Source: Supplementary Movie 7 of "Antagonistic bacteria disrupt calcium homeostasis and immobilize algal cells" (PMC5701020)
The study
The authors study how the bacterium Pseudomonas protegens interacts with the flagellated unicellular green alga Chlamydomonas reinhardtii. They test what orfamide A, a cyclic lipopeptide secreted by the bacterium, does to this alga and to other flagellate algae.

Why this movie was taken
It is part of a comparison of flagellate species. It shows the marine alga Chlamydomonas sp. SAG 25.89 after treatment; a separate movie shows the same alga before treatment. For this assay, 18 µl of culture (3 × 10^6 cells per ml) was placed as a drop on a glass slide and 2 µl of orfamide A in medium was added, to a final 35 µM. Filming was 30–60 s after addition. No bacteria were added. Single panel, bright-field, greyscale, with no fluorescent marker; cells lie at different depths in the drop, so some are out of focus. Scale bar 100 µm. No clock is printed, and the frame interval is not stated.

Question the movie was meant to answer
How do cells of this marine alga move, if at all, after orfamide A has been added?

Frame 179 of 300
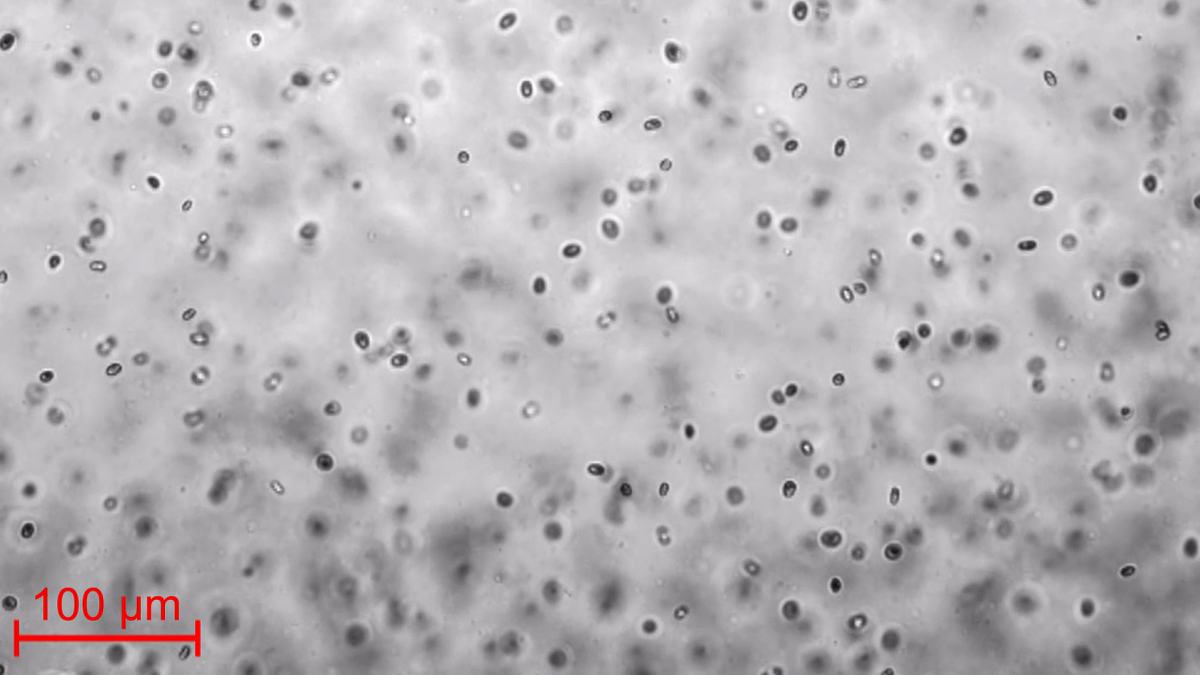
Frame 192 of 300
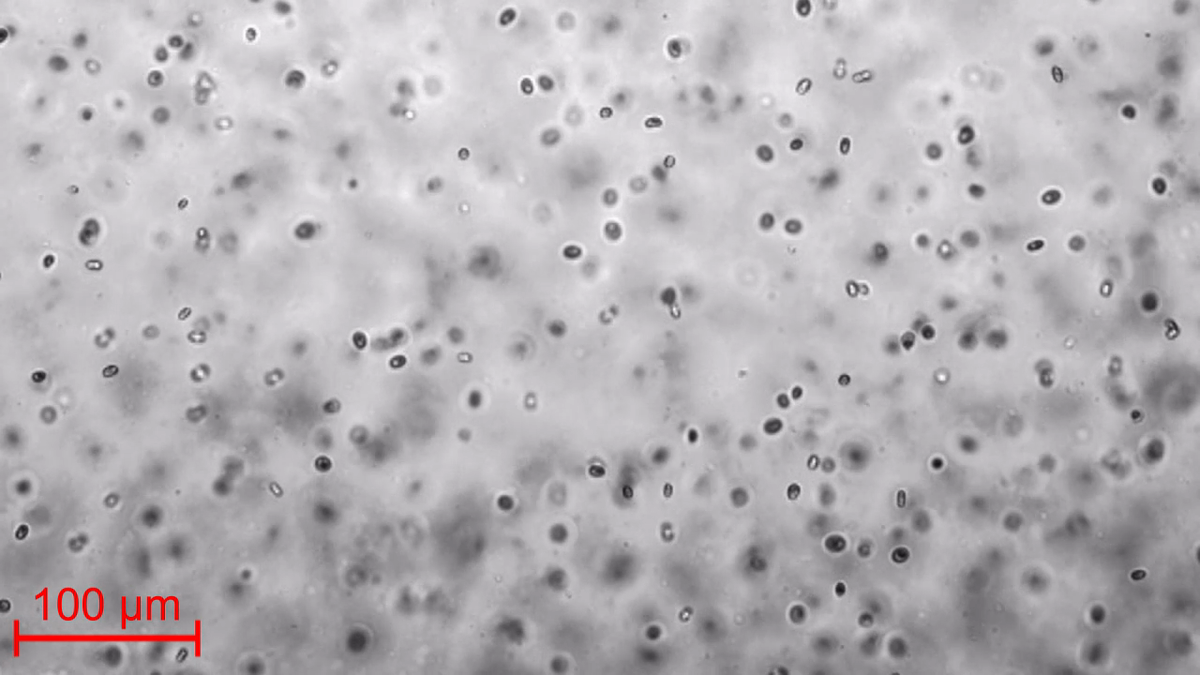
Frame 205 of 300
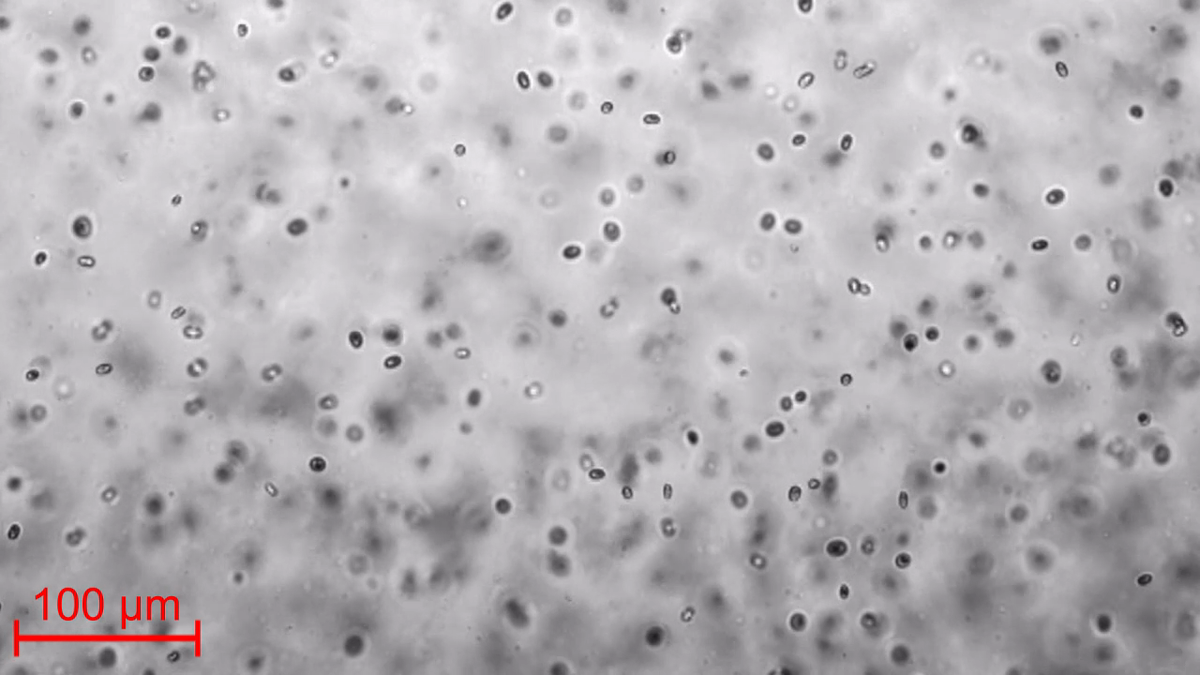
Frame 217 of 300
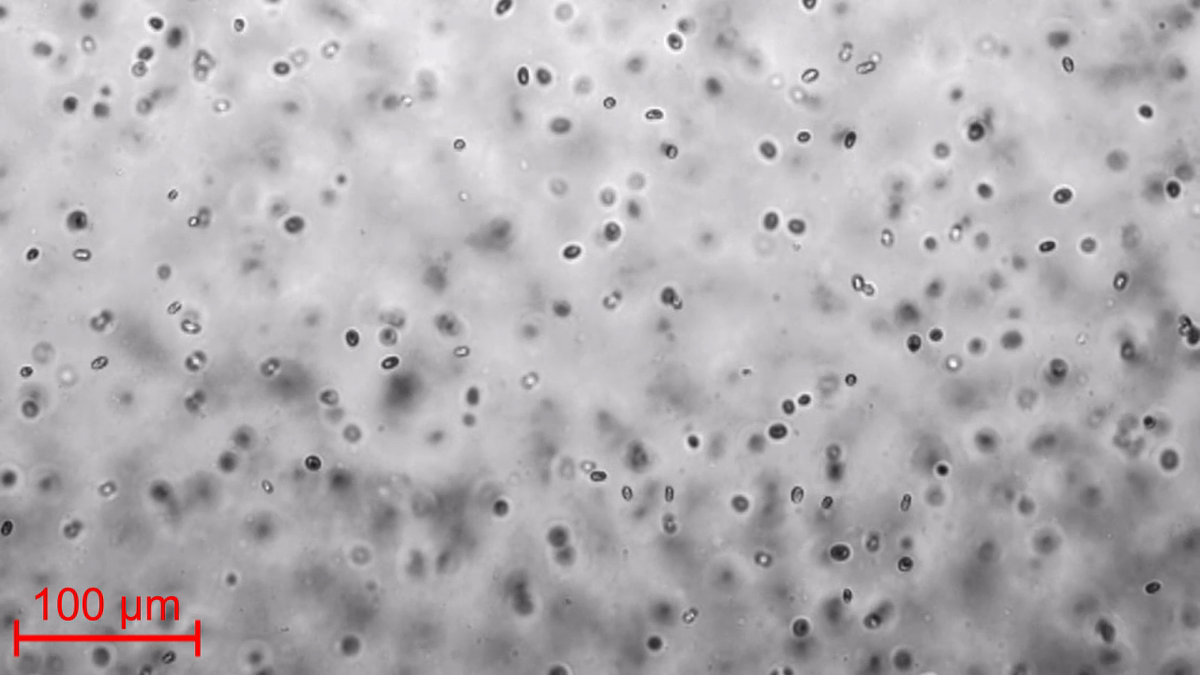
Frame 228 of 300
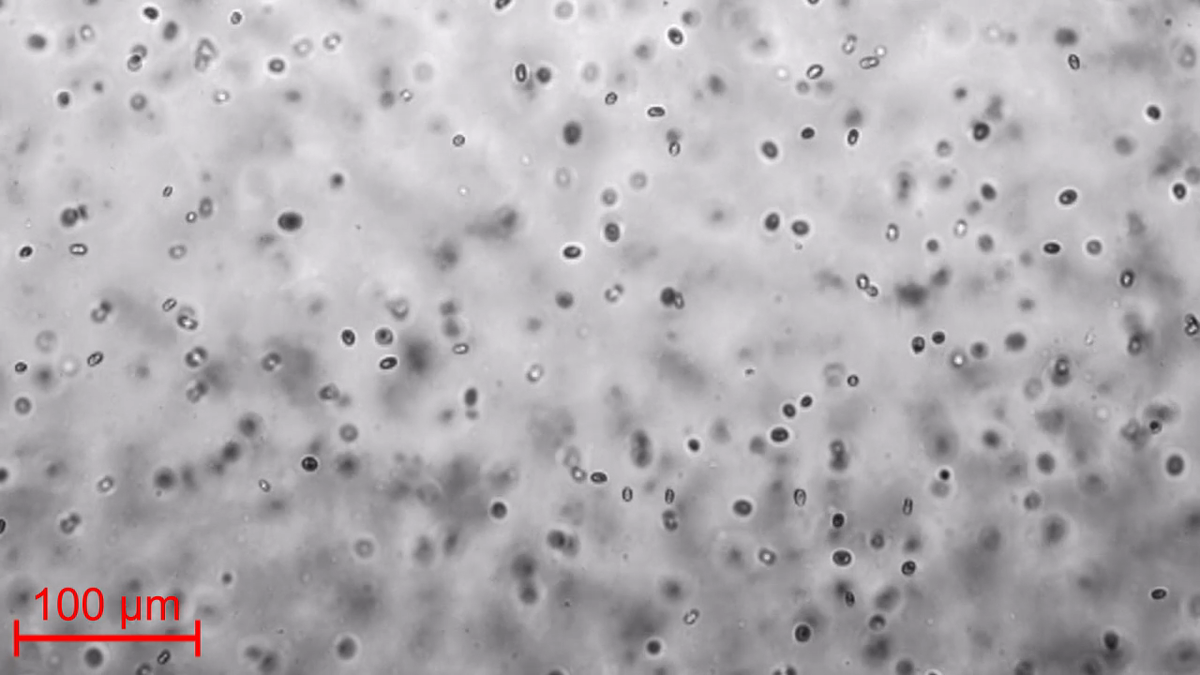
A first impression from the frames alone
Fast runs change from mixed headings to mostly up and left. Before about frame 150 the fast runs go in many directions: upper left, lower right, both ways across the right half, downward from the upper edge, and right to left. After about frame 165 almost every fast run I logged heads toward the upper edge, the left edge or both: the small stop-and-go cell, the cell in from the right edge, two climbers left of the midline, the long climber of 214-260, and the lower-left swimmer of 270-300. The main exception is a cell moving about 35 µm inward from the left edge near frames 280-291. Their speeds far exceed the stream, so advection alone does not set these headings. Phototaxis to stray or stage light, or response to a gradient in the drop, are possible guesses. If it is phototaxis, these cells would still have working eyespot and flagellar Ca2+ signalling under orfamide A. Only about eight independent cells are involved, so chance is a serious alternative.

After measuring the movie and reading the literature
Late swimmers lean up-left; probably chance
After a bacterial toxin had stopped most cells of a marine alga, the few still swimming headed in all directions early in one film, while 8 of 10 counted later headed mostly up or left, a lean that chance could give and that at least one of them, probably two, lost again by swimming another way.

The tests that would settle the cause cannot be run here: there is no changed light direction and no second treated film of this alga, and the untreated film is confounded by flow. The split-corrected statistic came out borderline.

Orfamide A stops most cells of this marine Chlamydomonas, leaving a few fast swimmers among drifting neighbours. The first reader saw these swimmers go every way and, after about frame 165, mostly up and left.

I isolated objects that pass through a pixel briefly, so drifting cells vanish and swimmers leave beaded trails, then tracked them and cut tracks into bouts. At about 6.3 µm per frame, far above the drift, these cells are swimming. Counting each cell once, 10 of 22 early headings and 8 of 10 late ones fall in the up-left half-plane (early R = 0.16, late R = 0.69, naive p = 0.005). The lean survives other weightings and omission of flow correction, and the six late-only cells show it too (p = 0.022). So the pattern is in the pixels.

It is weaker than described. The climber of 134-184 turned and ran about 200 µm to the right. Another climber probably turned down and left. Four of the ten late cells also count early. Allowing for a split chosen after viewing, p is about 0.05-0.06; the simple early-late permutation gives 0.010, or 0.0495 without doubtful tracks. I take chance among a few persistent swimmers as the leading reading, about 65%; this is inference.

The same alga before treatment shows no stable up-left preference, but its answer changes with flow correction. C. reinhardtii Movies 2 and 5 share no direction; Movie 13 was only viewed and Movie 3 not examined.

Is there a cue? The lower field darkens steadily, so late runs lead out of the dark side, but there is no step at the claimed change. Light direction is not given in the Methods read. Deep layers stream diagonally in both halves. Phototaxis, eyespot function and flagellar Ca2+ signalling are all untested.

The paper says the alga lost motility to a large extent, and the passages read analyse no headings; Fig. 2 shows C. reinhardtii only. PMC11009677, the nearest later paper opened, assigns the eyespot effect to another toxin. What remains is a lean of 8 of 10 cells in one film, needing longer replicates under a controlled light direction.

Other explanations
Phototaxis to stray or stage light, about 12%. For: 8 of 10 late cells within 96-160 deg. Against: early cells under the same lamp are isotropic, no light change is known, at least one cell turns away, Methods give no light direction. Needed test, impossible here: change light direction or colour.
Gradient or crowding response, about 10%. For: the lower field darkens (lower-left block 182 to 147, top-left 208 to 198), so late runs lead out of the dark side. Against: darkening is gradual with no step at 150-165, and one cell swam back down. The chemical gradient was not measured.
Shear or flow steering, about 8%. For: out-of-focus layers stream diagonally. Against: they do so in both halves; shear itself was not measured.
Tracking, merging or field-edge bias, about 5%. For: merges by hand, checked by eye at three places only; entry and exit bias was not modelled. Against: lean survives without flow subtraction or hand bouts.

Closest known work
PMC5701020 (opened in passages) is nearest: same movie; reports loss of motility and nothing on headings of residual swimmers. PMC11009677 (opened in passages): orfamide A deflagellates C. reinhardtii through Ca2+ disruption; protegencin is the toxin that targets the eyespot; no headings in those passages. PMC7358129 (opened by keyword, no match; abstract only): TRP agonists immobilise and deflagellate Chlamydomonas. PMC3378596 and PMC5471259 (abstracts only): phototaxis gives polar order or accumulation of Chlamydomonas, with an imposed light and no toxin. Left as new: only an unestablished lean of 8 of 10 cells in one movie.

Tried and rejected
Nearest-neighbour tracking broke up fast runs and was replaced by transient-foreground tracking, which recovers the runs the reader named. Movie 6: fixed-flow correction gave R = 0.72 downward in the last quarter; full correction gave left/up-left means roughly opposite to the flow in several windows; lab frame gave downward means, p = 0.001-0.14. These disagree, so no Movie 6 bias is claimed either way. Within the flow-corrected Movie 6 data, ten random swimmers reach R >= 0.69 in 1.6-8% of draws; this frame is confounded, so it is reported but not relied on.

